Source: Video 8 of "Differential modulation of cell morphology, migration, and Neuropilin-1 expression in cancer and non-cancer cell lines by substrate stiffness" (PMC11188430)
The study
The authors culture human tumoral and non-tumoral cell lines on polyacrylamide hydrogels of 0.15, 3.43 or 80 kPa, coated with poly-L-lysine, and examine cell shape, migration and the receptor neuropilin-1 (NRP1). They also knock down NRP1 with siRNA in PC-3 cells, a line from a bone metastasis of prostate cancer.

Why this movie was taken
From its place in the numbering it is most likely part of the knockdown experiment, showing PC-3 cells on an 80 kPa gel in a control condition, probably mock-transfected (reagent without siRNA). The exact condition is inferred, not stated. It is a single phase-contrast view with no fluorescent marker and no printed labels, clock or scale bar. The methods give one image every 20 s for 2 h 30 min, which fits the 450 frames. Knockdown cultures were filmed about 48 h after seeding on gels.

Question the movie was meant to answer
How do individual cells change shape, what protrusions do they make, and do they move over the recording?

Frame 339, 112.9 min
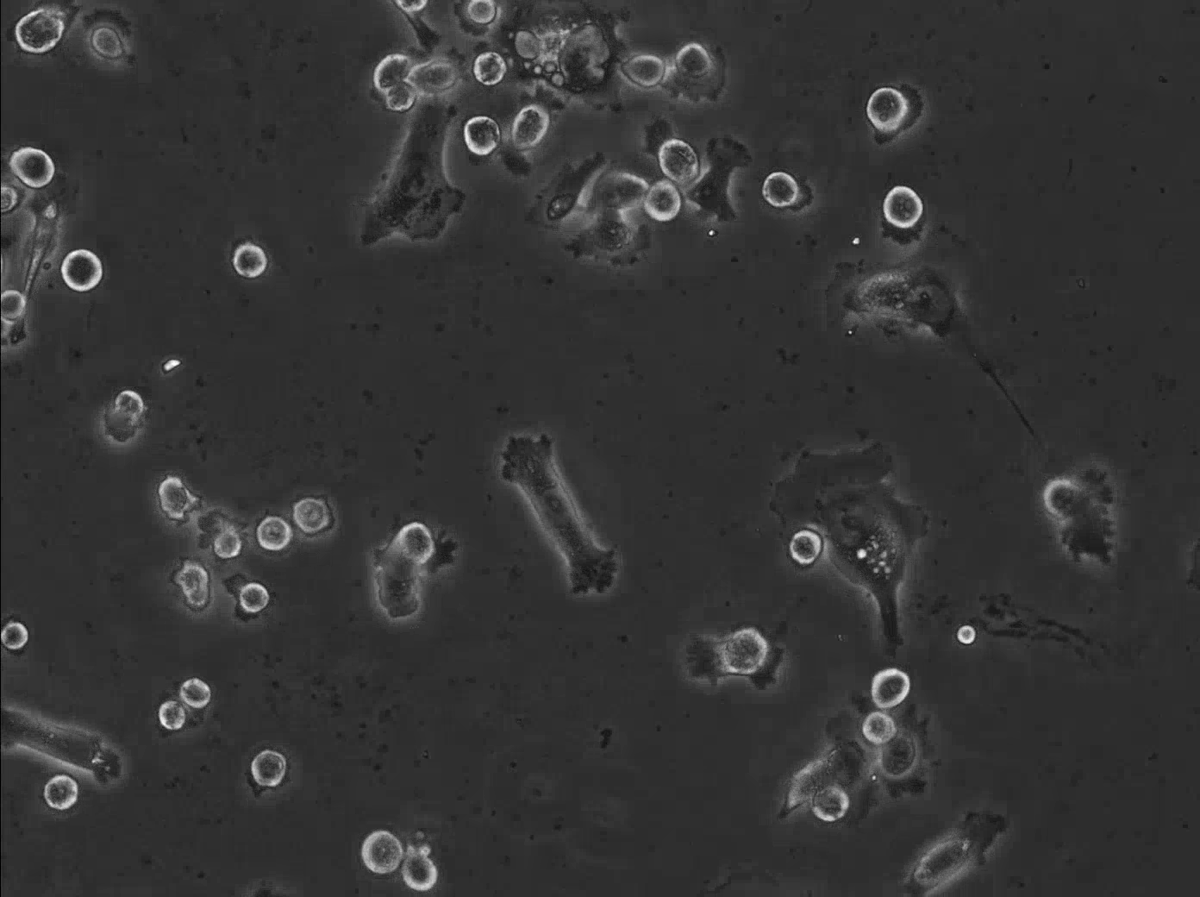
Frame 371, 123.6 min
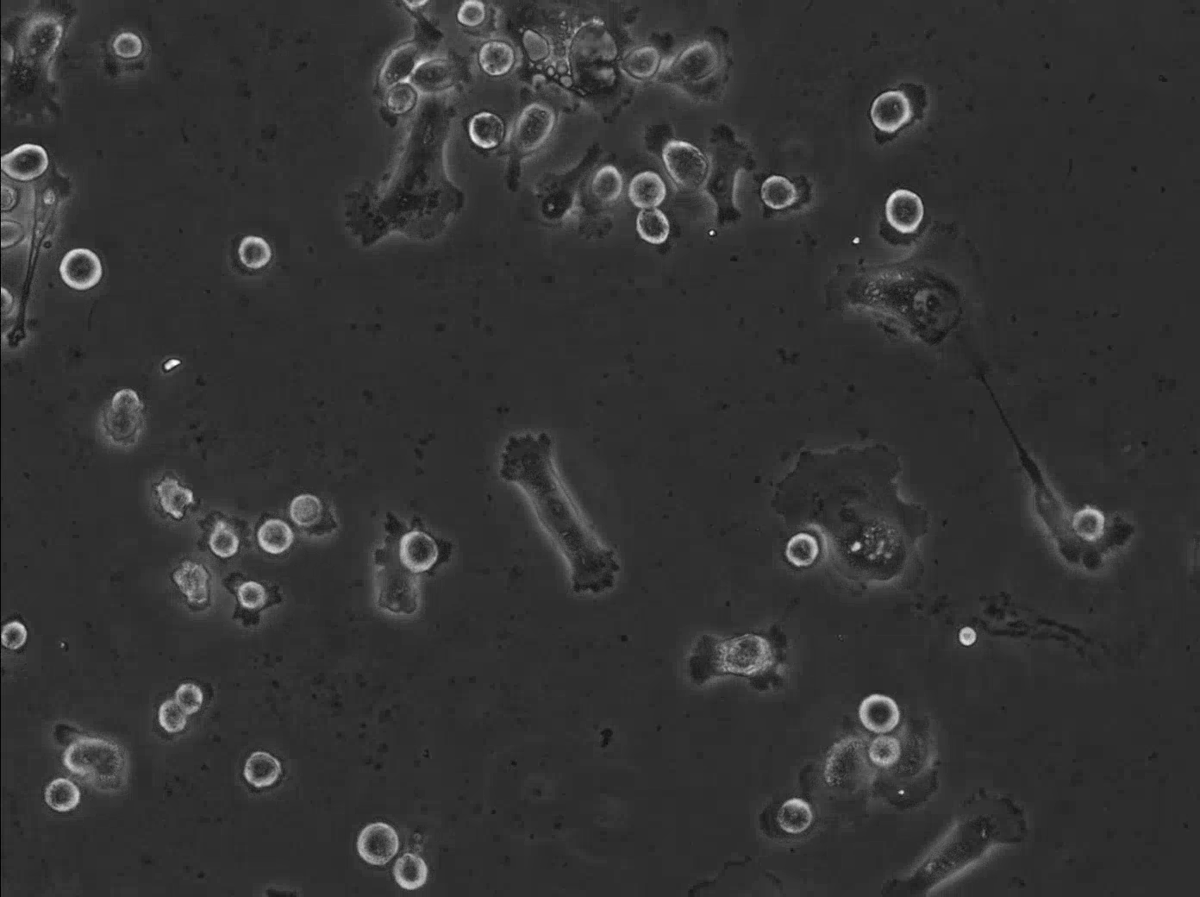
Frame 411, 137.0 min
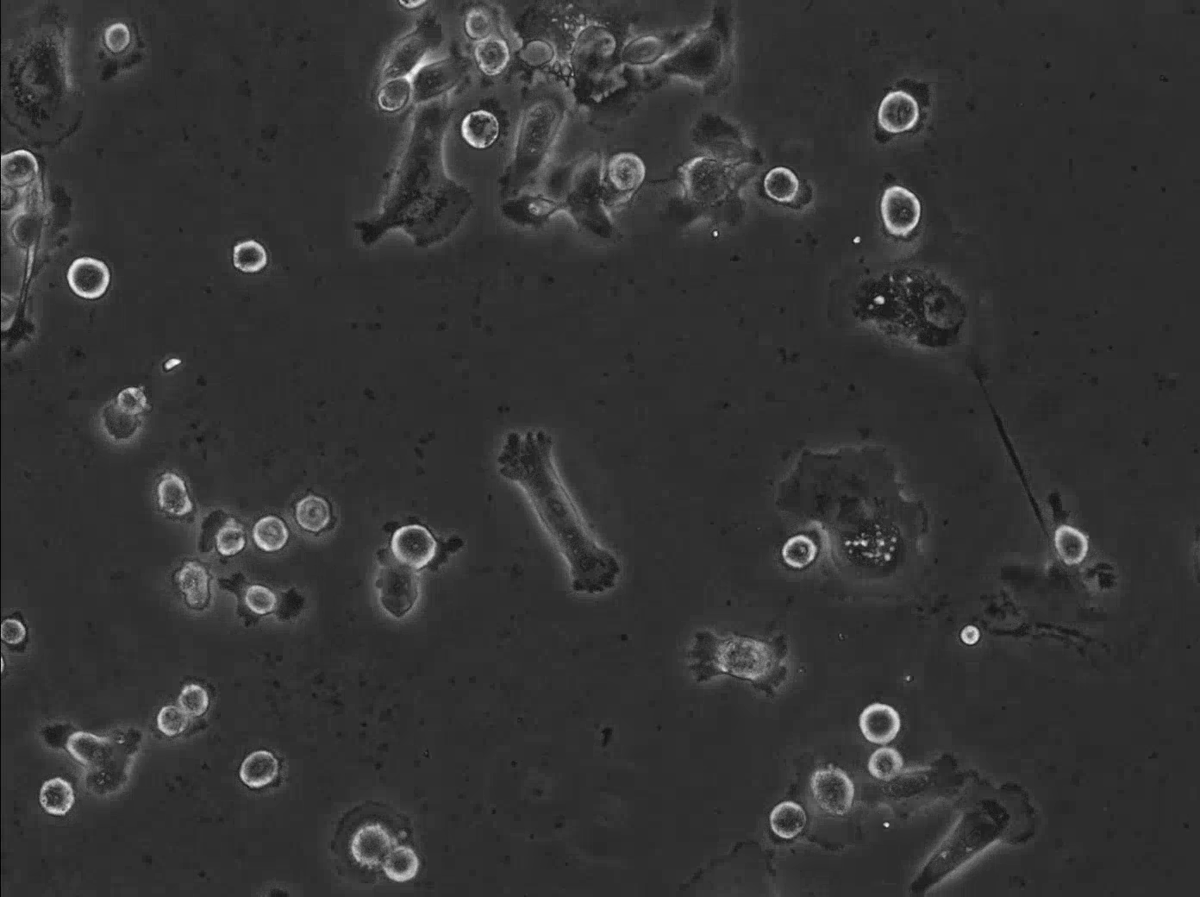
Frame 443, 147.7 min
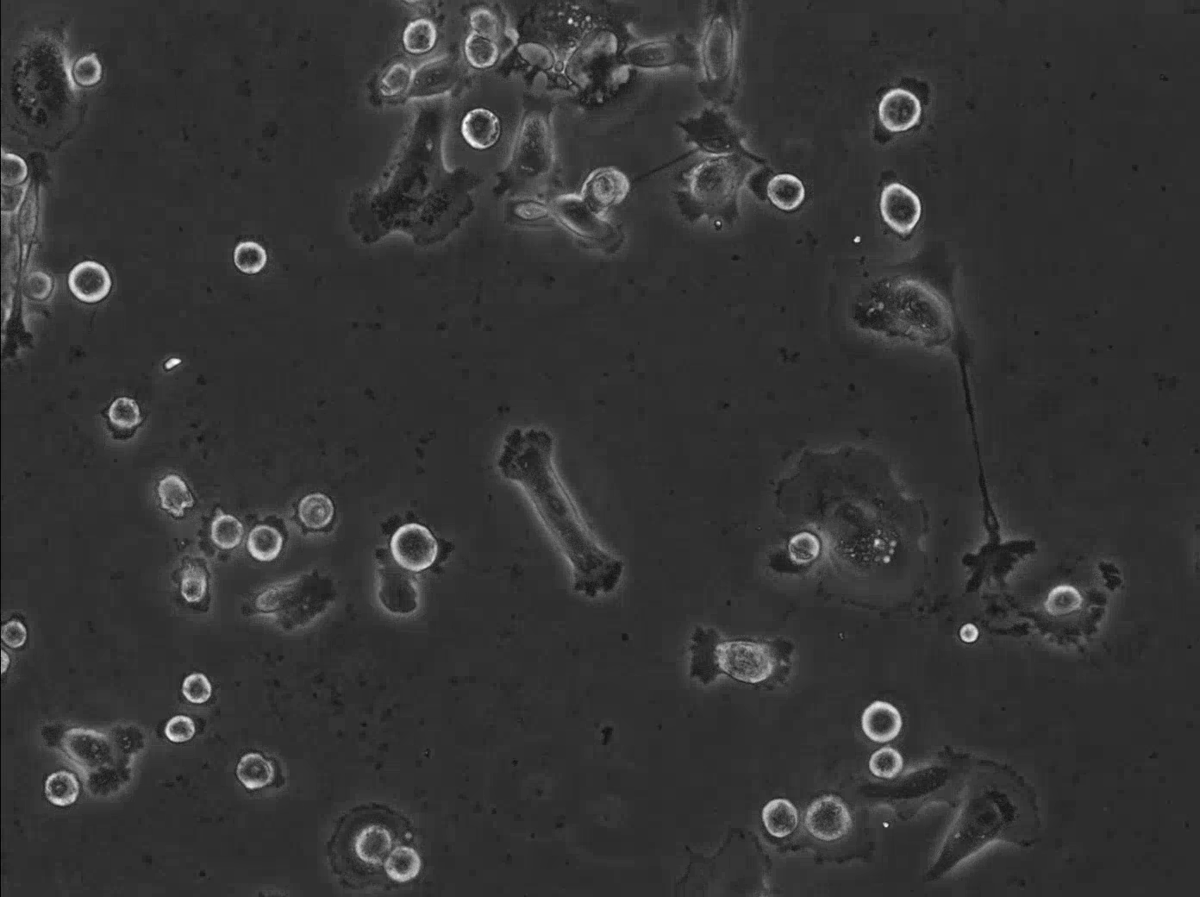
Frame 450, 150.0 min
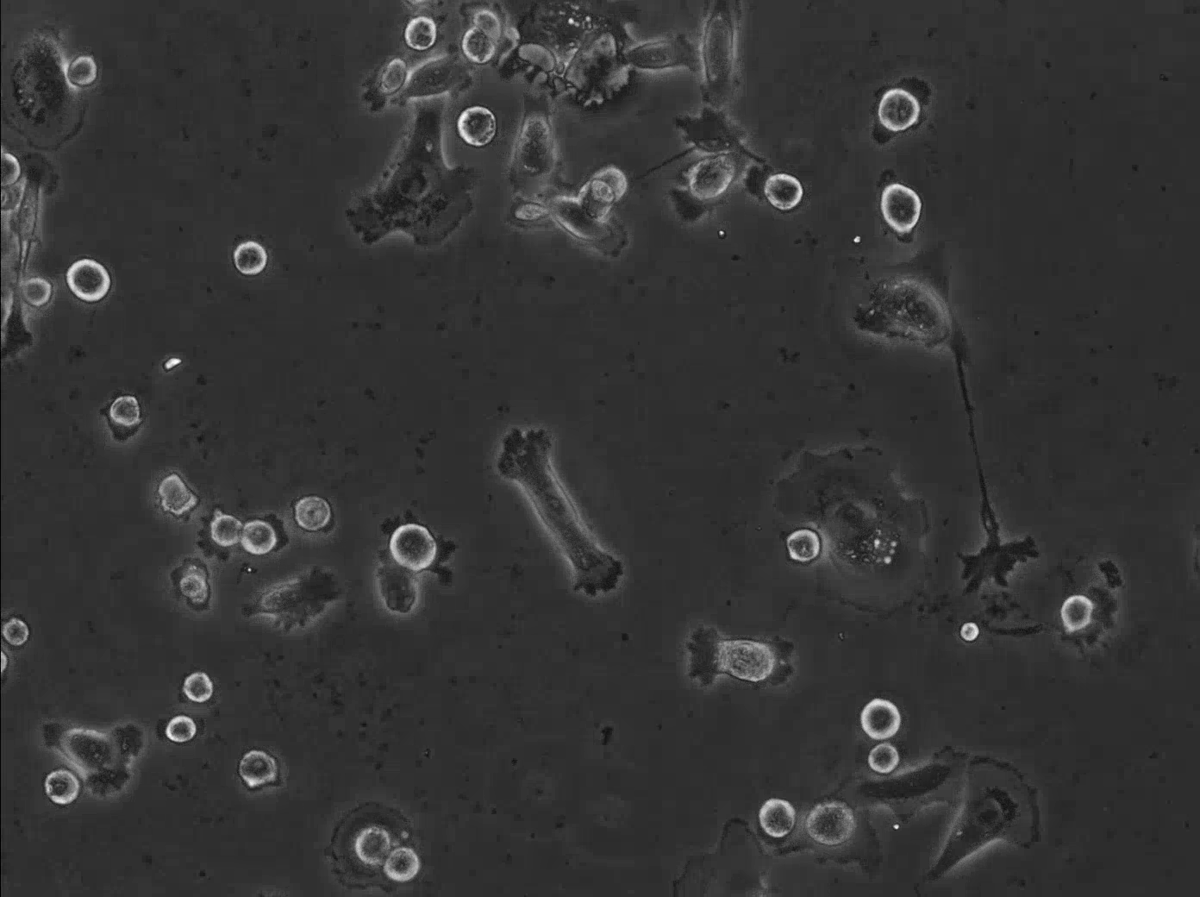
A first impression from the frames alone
Two different cells spread onto ground that the flat neighbour left about two hours earlier. Seen: the flat neighbour leaves dark strands from about 11-17 min and they persist as fixed marks. From about 132-141 min, the small cell flattens into a lobed patch that overlaps this trail. The compact fan at the end of the large cell's strand forms beside the trail, on or near ground the flat neighbour had covered. Established: poly-L-lysine has no specific integrin ligand, and migrating cells can leave retraction fibres, membrane and matrix behind. Inference: the footprint may be a better adhesive patch than bare gel, so a past migrant would decide where later cells can grip. If so, local adhesion history, not only stiffness, would shape protrusion and travel in this assay. Two cells in one place could still be chance.

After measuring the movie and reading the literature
Small cell spreads over a neighbour's old trail
In one movie, one small prostate cancer cell spread over strands that a neighbour had left about two hours earlier and part of the trail was then no longer visible, but our tests did not show that cells prefer visited ground.

The central test did not favour the proposal: this film does not show that ground left by one cell attracts later cells. Staining of the strands, which would settle what they are, cannot be done here.

When a crawling cell pulls in its rear it can leave strands stuck to the ground. In this mock-transfected PC-3 movie (supplement) a flat cell does so in the first quarter hour, and the strands stay put for about two hours. The first reader saw two cells occupy the place later.

One of the two does spread on the strands: a small cell flattens over their right half at 139-146 min. The other, a fan at the end of a large cell's strand, does not touch them. It lies on formerly covered ground, but random rotations of the fan overlap such ground equally. The small cell's overlap is about twice the rotated mean, yet 4 of 36 angles reach it. In the frames viewed from about 210 to 411 the two stayed close together, so they are not independent cases.

Across whole fields, re-entry of ground left by another cell was above that of untouched ground in 4 of 4 movies, but clearly so in only 2 of 4, and not in this one. Played backward, the ratio was higher in 4 of 4, with overlapping intervals. Busy places would explain this. The backward control is imperfect, so a modest effect remains possible. A ligand-free gel is also doubtful, as gels were soaked in growth medium.

One further event was seen. When the small cell rounds up, a strand piece beside it is no longer visible while its neighbour remains. Dragging or uptake is possible but untested. Against it: the piece had been fading before contact, the gap lies near a bright halo and is seen only in the last few frames, tip positions disagree between frames, and other marks were not clearly lost more often after being covered.

In the source paper I opened Figures 3, 4 and 8, the supplement and keyword passages, and found nothing on trails; Figures 1, 2, 5, 6 and 7 remain unopened. The nearest known result is cancer cells adhering to and engulfing fibroblast tracks (PMC10431708), with related findings on vesicle trails (PMC7190671) and matrix footprints (PMC8257581). What is left as new is at most a single unlabelled example between two PC-3 cells.

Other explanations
1. Footprint preference (visited ground grips better): about 20%. The test it needs came out no better than its control. Clean frames, forward against reversed odds ratio: main 1.36 [0.95-2.72] / 1.77 [1.15-3.21]; Video 7 1.86 [1.31-3.20] / 2.26 [1.36-3.69]; Video 9 1.36 [0.81-2.78] / 2.33 [0.29-9.78]; Video 10 1.54 [1.19-1.87] / 2.17 [1.35-4.22]. Intervals overlap, and reversal is only a partial control because revisits are roughly time-symmetric, so a modest effect is not excluded. Self-revisits were detected (forward 2.4-2.6), so the measure works. The decisive tests, staining of the strands and a uniform-ligand gel, cannot be run on this movie.
2. Drift, compression or segmentation artefact creating the whole overlap: about 5%. Against: the trail is stable over about 350 frames.
Separate question, the missing strand piece: dragging or uptake about 25%; otherwise hiding by halo or lamella, fading, or unknown.

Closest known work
Nearest: PMC10431708 (opened): fibroblasts leave membranous tracks; MDA-MB-231 cells prefer to adhere on them, engulf and erase them. Same: a cancer cell spreads on a migrant's fixed strands. Differs: labelled tracks, fibroblast to cancer, statistics. Left as new: at most one unlabelled PC-3-to-PC-3 example on poly-L-lysine gel.
PMC7190671 (opened): HT1080 cells protrude toward and over exosome trails and internalise deposits, median 6 min; differs in labelled nanoscale vesicles.
PMC8257581 (opened): footprints with fibronectin and laminin increase spreading and persistence of a second batch of MDCK cells; Caco2 also move more persistently. Differs in patterned fibronectin and conditioned substrates.
PMC9091308 (opened): breast cancer cells follow hyaluronan and vesicle-rich trails; no removal event in the passages read.
PMC9786993, PMC9817827 (not opened, search openings only): migrasomes, uptake by neighbours.

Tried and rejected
First whole-field run had flooded frames: Video 9 forward gave nonsensical ratios; main, away from other cells, 1.66 [1.21-3.11] forward against 3.20 [1.52-6.77] reversed; Video 7, 1.91 against 2.15; ages of 30 min or more, main 1.44 [1.08-2.61], Video 7 1.66 [1.02-3.18]; Video 10 2.92 [1.89-4.43], its reversed run not reached. Replaced by the clean-frame run, in which main's interval includes 1.
Loss of early marks, covered against never covered: main 2% of 43 against 1% of 94; Video 7 18% of 44 against 12% of 199; Video 9 2% of 47 against 1% of 159; Video 10 5% of 237 against 0% of 5, unusable. Goes against general clearing by cells. Unfiltered frames in main and Videos 7, 10; the late-window median misses last-minute losses; marks may be debris.
Pulling of the cut end: not established. Strand tip x1024-1026 to frame 442, 1028 at 444, then 1016 at 445-448 (shorter or fragmented) and 1034-1035 only at 449-450; templates at x1030-1044 moved but matched at 0.4-0.6. Dark area at x1030-1090 had fallen from 157 (frame 400) to 56 (frame 436) before the cell rounded, so the lamella alone masks the strands.

